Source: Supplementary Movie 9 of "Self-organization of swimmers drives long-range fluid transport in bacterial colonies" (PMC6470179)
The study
The authors examine how motile cells of flagellated bacteria behave at the edge of colonies and of liquid drops on agar, using phase-contrast and fluorescence microscopy, cell tracking and a hydrodynamic model.

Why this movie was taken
It is part of the single-cell description at low cell density. E. coli HCB1737 cells (wild-type motility, FliC S219C) express GFP in the cell body, and their flagellar filaments are labelled with Alexa Fluor 546 maleimide. A diluted 1-µl drop sits on 2% LB agar with 0.002% Tween 20. Imaging is by epifluorescence with a 20x objective and a GFP/mCherry dual-band filter; the movie is greyscale, so body and filament signals are not separated by colour. Single panel. The white dashed line marks the drop edge. The printed clock runs from 0.00 to 2.35 s over 48 frames, about 0.05 s apart. Scale bar stated as 20 µm.

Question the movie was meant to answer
How does an isolated swimming cell move and orient near the drop edge, and how do its flagella lie relative to the cell body?

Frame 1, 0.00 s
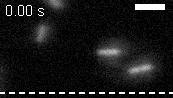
Each E. coli cell here is a self-propelled swimmer confined in a wedge of liquid that thins toward the dashed drop edge, with agar below and air above. From other work, several flagella arise around the body, each turned by a proton-driven rotary motor. Counterclockwise rotation gathers the helical filaments into a bundle that pushes the cell forward, while clockwise rotation of one or more motors loosens it and reorients the cell. Nearby surfaces also turn swimmers, because body and bundle counter-rotate. Seen from the liquid side, paths bend clockwise at a no-slip wall and counterclockwise at a slippery free surface [PMC4438609]. Viewed from above this drop, an agar floor and a slippery air ceiling should therefore both turn a cell clockwise; a ceiling stiffened by adsorbed molecules would turn it the other way. The S219C cysteine lets the dye mark filaments, so the experiment can ask how body and bundle point as a lone cell nears the edge.

At this moment a few well-separated cells lie inside the drop. The two nearest the edge, roughly 15–30 µm from it, lie nearly parallel to it; one farther in points more steeply toward it. The two near cells appear as bright, blunt rods about 15 µm long, probably the GFP-filled bodies with some blur, surrounded by faint haze that may be filaments. That is far longer than a typical 2–3 µm body, so either these cells are elongated or the stated scale is too large. Swimming direction cannot yet be assigned.

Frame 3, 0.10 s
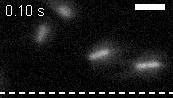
Three of the cells are making runs, each moving roughly along its own long axis, as expected if counterclockwise motors keep a bundle pushing from behind. This gives swimming directions: the two cells nearest the edge move apart in opposite directions, and the more distant upper cell heads obliquely toward the edge. The filaments should therefore lie at each rear end, but no distinct tail is yet visible.

In 0.10 s the middle cell turned about 15–20° toward the edge, counterclockwise in this view, while its neighbour turned slightly clockwise to lie nearly parallel. Body wobble is the simplest explanation. Agar and a slippery air surface would both turn cells clockwise from above, so a surface explanation of the middle cell's turn would need an air surface stiffened by surfactant. The fourth cell stayed put and may be stuck to the agar.

Displacements imply roughly 50–75 µm/s, fast for E. coli, whose swarm-derived cells swim around 25 µm/s in liquid [PMC6426603]. With the long bodies, this suggests the stated scale may overestimate lengths, so distances in micrometres are provisional.

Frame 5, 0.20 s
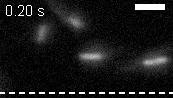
The three swimmers keep running, each now with dimmer light trailing its brighter rod, the clearest sign yet of a bundle pushing from the rear. The tail of the upper cell, advancing obliquely toward the edge, stretches far back along its path. The bright rods are therefore probably GFP-filled bodies and the faint tails dye-labelled filaments. Body-only rods of this length mean either unusually elongated cells or a stated scale that is about two- to fourfold too large; the high apparent speeds favour the scale, since the same correction would bring them into the normal range.

The middle cell's body swung back about 15–20° clockwise to lie parallel to the edge, mostly within 0.05 s, while it kept travelling the same general way. The rightmost body points some 20° off its path, which carries it away from the edge, with its faint tail closer to that path. Both fit body wobble, probably from a bundle misaligned with the body axis. The fourth cell stays put.

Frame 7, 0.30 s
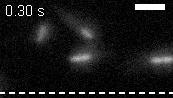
The three swimmers are still running, with no stop, reversal or bundle dispersal visible. They cover about 3–10 body lengths per second, a scale-independent measure that is ordinary for E. coli. The middle cell again pitched its leading end toward the edge by some 15–20° within 0.05 s, then swung partly back, while its centre drifted only slightly edgeward. This repeated swing supports wobble, probably as the body counter-rotates against an off-axis bundle. Body rotation is often around 20 Hz in other work, so 0.05 s sampling cannot give the wobble's true frequency.

The upper cell is advancing at roughly 45° toward the edge, trailing a straight, faint bundle longer than its body and well aligned with its path. Its body now looks narrower and sharper, so it has probably moved vertically toward the focal plane, perhaps as the liquid thins. The rightmost cell has rotated nearly parallel to the edge and is leaving the view, tail behind. The fourth remains in place, consistent with attachment.

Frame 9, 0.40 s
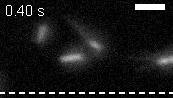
The three swimmers keep running under bundles that stay together, while their bodies wobble about the direction of thrust. The middle cell's body tips its leading end slightly away from the edge, then back toward it 0.05 s later, a swing of roughly 10–15° each way, yet the cell travels almost exactly parallel to the edge. It also looks thinner and sharper mid-swing, so the motion probably has a depth component, as expected if the body precesses around an off-axis bundle.

The upper cell now shows the same behaviour: its body steepens toward the edge by about 15°, then swings back as far, to lie shallower than both its path and its trailing filaments. Its track has steepened from about 45° to 55°, with the tail following slightly. That could be the start of a turn toward the edge or one phase of a helical path; two steps cannot tell them apart.

The rightmost cell continues out of view, with a faint tail behind it. The fourth still makes no headway.

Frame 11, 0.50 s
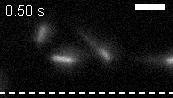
The upper cell's flagellar bundle keeps a steady line of thrust while its body swings around it. Its tail stays at about 45° to the edge, matching the cell's net path, but the body went from shallower than the tail to slightly steeper, mostly within the first 0.05 s. Its centre took a steep step and then a shallow one, as expected if an off-axis bundle makes the counter-rotating body trace a helix. The steady tail suggests that the steeper track just before was one phase of this wobble, not a turn.

The middle cell did the same a step later: its leading end swung about 13° away from the edge in the last 0.05 s, yet it kept travelling almost parallel to the edge, at less than half the upper cell's pace in body lengths. Only haze surrounds its rear, so its bundle cannot be outlined here.

The rightmost cell's long tail still lies behind it, nearly parallel to the edge, as its body leaves view. The fourth cell stays in place.

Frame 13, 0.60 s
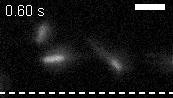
The upper cell's bundle is still driving it straight toward the drop edge, and nothing yet shows the edge steering or slowing it. In 0.10 s it advances about one body length, the gap ahead of it shrinking to one or two body lengths, while its trailing filaments hold at about 45°. Its body stays slightly steeper than the tail. A steep step followed by a shallower one fits the continuing wobble better than a turn. If confinement or a surface reorients it, that must happen farther into the thinning liquid.

The middle cell swings its leading end 15–20° back toward the edge within the first 0.05 s, then holds that tilt, yet keeps travelling almost parallel to the edge at about half the upper cell's pace in body lengths. Thrust and body axis therefore remain distinct.

The rightmost cell's bright body leaves view first, with dim haze still following, supporting the body-ahead, filaments-behind assignment. The fourth cell makes no headway.

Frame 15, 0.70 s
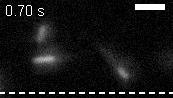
The upper cell's bundle carries it closer to the drop edge, still without a clear steering response. Its leading end is now about one body length from the dashed line. It takes a longer, shallower step and then a shorter, steeper one, while the trailing filaments steepen from just over 40° to about 50–55°. The body keeps nearly the same length and sharpness through the shorter step, so a change of tilt is not needed to explain it, but one short step cannot show that confinement is slowing the cell.

The middle cell gives the clearest wobble cycle yet: its leading end swings about 15° away from the edge, then back by 0.70 s, while its path stays nearly parallel to the edge. It covers about four fifths of the upper cell's distance, so its lower pace in body lengths mostly reflects its longer body. It passes the fourth cell without visible deflection.

The fourth cell holds its place and, within a few degrees, its orientation. Only haze remains of the rightmost cell.

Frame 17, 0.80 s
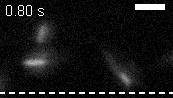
The upper cell now probably meets more resistance as it nears the drop edge: it slows while its bundle stays gathered behind it. Its body takes a moderate, steep step and then a much shorter one, covering only about half a body length in 0.10 s, compared with about a full one at 0.60 s. This second slow interval strengthens the case for slowing that I left open at 0.70 s. Drag from the thinning liquid between agar and air could cause it, though tilt in depth or weaker thrust remain possible. The leading end is about half a body length from the edge. The body still points edgeward at roughly 50°, with a slightly bent tail, so it has not turned parallel to the edge.

The middle cell keeps a steady pace and now outpaces it. Its leading end swings 10–15° toward the edge and back, the familiar wobble, while its path drifts slightly edgeward. The fourth cell stays in place.

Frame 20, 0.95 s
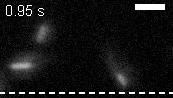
The upper cell has stopped gaining ground toward the drop edge, although its body still points at it. After a last slight advance, its leading end holds about half a body length short of the dashed line, and the body steepens to roughly 60°. In the final 0.05 s its centre shifts about a quarter of a body length along the edge, opposite to the along-edge part of its heading. Thrust along the body axis cannot explain that shift. Its counter-rotating body may be rolling against the agar or air surface, though wobble or local flow could do the same. The stall supports the slowing reported at 0.80 s and suggests that confinement balances thrust. Its filament tail becomes fainter and more diffuse, so bundle loosening at the start of a tumble, or defocus, remains possible.

The middle cell completes another wobble, its leading end tipping about 20° edgeward by 0.90 s and returning to parallel. It keeps swimming, now drifting more clearly toward the edge, with faint filament haze behind it. The fourth stays put.

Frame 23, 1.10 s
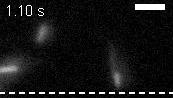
The upper cell is now pivoting at the drop edge: its bundle still trails behind while its body slides along the edge instead of advancing. Over 0.15 s the leading end stays about half a body length from the dashed line, while the body's centre shifts roughly a third of a body length along it, in the same direction as the 0.95 s sidestep. The far end of the tail ends up displaced the opposite way, so body and filaments swing together, clockwise in this view, until they stand nearly perpendicular to the edge. A steady one-way shift favours a surface interaction over wobble: a counter-rotating body and bundle beside a surface are pushed oppositely sideways. If this is an unmirrored view from above, a body rolling on the agar would move to the cell's right and turn it clockwise, as seen. A slippery air surface overhead would turn it the same way, whereas one stiffened by surfactant, which can remove the usual slip [PMC5822344], would oppose it. Local flow remains possible. The tail is again distinct, weakening my suggestion of an incipient tumble.

The middle cell tips edgeward and partly back, still swimming as it leaves view. The fourth stays put.

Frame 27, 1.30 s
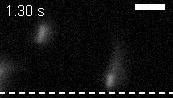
The upper cell's pivot has carried it through perpendicular, so thrust now begins to point along the edge in the direction its body was already sliding. Body and filament tail swing clockwise together by about 20–25° in 0.20 s, the body shifting roughly half a body length one way while the tail's far end moves a similar distance the other. The leading end stays just short of the dashed line. The body's sideways steps lengthen over the interval, as expected if forward thrust increasingly adds to lateral rolling. Continuing the same sense across perpendicular strengthens surface torque over wobble; agar interaction remains my preferred guess, with local flow not excluded.

The tail looks broader and fainter but stays on the rear side. Its filaments may be partly spread, or smeared by sweeping and defocus; nothing shows a tumble.

The middle cell's body leaves view, with filament haze trailing behind. The fourth stays put.

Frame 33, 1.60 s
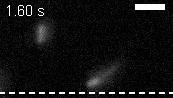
The upper cell has turned from pointing at the drop edge to swimming along it, and its flagellar bundle now supplies much of the push in that direction. In 0.30 s the body swings a further 50° or so clockwise and the filament tail nearly 40°, somewhat faster than before, until both lie about 25–35° from the edge, the body leading the turn slightly. The body travels just over one body length along the edge, also faster than in the last interval, as expected when thrust adds to lateral rolling. Its leading end stays about the same short distance from the line despite still pointing edgeward, so confinement is probably resisting the edgeward part of the thrust.

A blocked front end would itself now turn the cell parallel, in the same sense as the agar torque. Before perpendicular it would have opposed the turn, so surface torque remains my preferred guess for starting it.

The tail narrows again behind the body, so its breadth at 1.30 s was probably sweep or defocus rather than unbundling. The fourth cell does not travel but has begun to swing about its edge-facing end, by some 10° counterclockwise in this view, which suggests attachment near that end.

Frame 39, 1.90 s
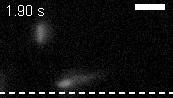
The upper cell now runs along the drop edge with its bundle pushing from behind, and its turn is slowing as body and thrust approach parallel. It covers about two body lengths in 0.30 s, nearly twice the previous interval, as expected when more of the thrust points along the edge. Its distance from the line barely changes.

The filament tail swings less than 20° further, to roughly 15° from the edge, compared with nearly 40° before. A blocked front end turns a cell less strongly as it becomes parallel, so the slowing suggests that confinement now helps set its orientation. The agar torque I favour for starting the turn need not fade this way. The body reaches nearly parallel at 1.85 s, then tips back about 10° edgeward, so wobble persists while the filaments stay inward of the body.

The fourth cell keeps its place and its new tilt, now almost perpendicular to the edge. The dim haze near where the middle cell left was already there at the start and is unchanged, so it is probably a separate stationary, defocused cell rather than that cell's filaments.

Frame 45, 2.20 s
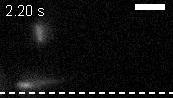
The upper cell has settled into a run along the drop edge and is still gaining speed, with the bundle behind it now pushing almost parallel to the line. It covers nearly three body lengths in 0.30 s, and its steps lengthen through the interval until its pace is back near that of its free approach, as expected once little thrust is lost toward the edge.

The filament tail swings only about 7–10° more, to less than 10° from the edge, still trailing inward. The remaining thrust should therefore point slightly edgeward and hold the cell there, while its distance from the line hardly changes. Agar torque alone would keep turning it clockwise and away from the edge, so something probably balances it here. A blocked front end cannot, because it turns the cell the same way. The liquid may be too thin for the trailing filaments to swing farther edgeward, or an air surface stiffened by surfactant may supply an opposing torque.

The body still tips by 5–8° between some frames, slightly less than during the approach; damping by confinement is possible but weakly supported. No tumble is visible. The fourth cell has swung about another 10° the same way about its edge-facing end, without travelling.

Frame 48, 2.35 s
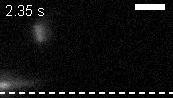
The upper cell keeps a steady run along the drop edge, with its turn now essentially finished. It takes steps of roughly half a body length per 0.05 s, about one and a half in all before its front leaves view, and its distance from the line hardly changes. The filament tail stays behind the body and slightly inward, within about 5–10° of the edge. That near-constant angle strengthens the idea that something balances the clockwise surface torque I favour, probably the thin liquid restraining the trailing filaments or a stiffened air surface. A weak haze also travels along the body's inward side, perhaps from stray filaments or defocused light. No tumble is visible.

For this cell, then, the movie shows an oblique approach, stalling, a sidestep, a clockwise pivot and edge-following with the bundle trailing. If the view is unmirrored from above, it circulates clockwise around the drop. One cell cannot establish a general preference or separate the torques. The fourth cell has not travelled, but since about 1.2 s it has swung some 30° in one direction about its edge-facing end, which fits one-end attachment better than rocking.

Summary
E. coli swim by gathering rotating flagellar filaments into a bundle that pushes from behind while the body counter-rotates. Here this machinery works in liquid that probably thins toward the drop edge, between agar and air. From 0.00 s three cells run and a fourth stays in place. Two swimmers cross the view in opposite directions, roughly parallel to the edge, their bodies wobbling about the direction of travel. The third approaches obliquely with its filament tail behind, slows near 0.80 s and stalls at about 0.95 s, just short of the edge. It then slides sideways and pivots clockwise through perpendicular (1.10–1.30 s), swings toward parallel (1.60–1.90 s) and runs along the edge, regaining its approach speed, until its front leaves view at 2.35 s. No tumble is visible, so mechanical interactions probably turn it: rolling on the agar may start the pivot, and confinement may align and hold the cell. A slippery air surface would add to the agar's clockwise turning as seen from above, whereas one stiffened by surfactant would oppose it. These causes are inferred, and local flow is not excluded.

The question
The movie answers partly. For one cell, the sequence is clear: it points at the edge with its tail behind (0.40, 0.80 s), turns past perpendicular (1.30 s), then follows the edge with the body nearly parallel and the tail trailing within about 10° of the edge, slightly inward (2.35 s). If the view is unmirrored from above, it circulates clockwise around the drop. The slightly edgeward thrust this implies could hold it there. In the study's companion movies of sparse P. mirabilis and B. subtilis, a cell also points at the edge, pivots clockwise and moves off clockwise, later drifting inward, which fits a persistent clockwise torque. Body and filaments are assigned from brightness and swimming direction, because the signals are not separated. One encounter here cannot establish a general preference, separate agar, air and confinement effects, or show how long edge-following lasts.

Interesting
First, the cell stalls pointing at the edge, yet later runs along it at about 10 body lengths per second, the same as its approach. The barrier may therefore resist edgeward motion more than swimming itself, perhaps by capillary confinement. Moderately sure; map liquid thickness and compare speed with heading across many cells, varying surfactant.

Second, bodies wobble by 10–15° while paths stay steadier. The middle cell's swing recurs about every 0.15 s, regular enough for precession around an off-axis bundle, although a faster rotation sampled every 0.05 s could look the same. The turning cell wobbles only slightly less beside the edge. Fairly sure of wobble, unsure of damping; image at several hundred frames per second with separate body and filament channels.

Third, the fourth cell never travels, yet from about 1.2 s it swings some 30° in one direction about its edge-facing end. Attachment near that end is likely; active motors, passive flow or slow detachment could drive the swing. Low confidence on the cause; compare with paralysed motA mutants and track beads for flow.

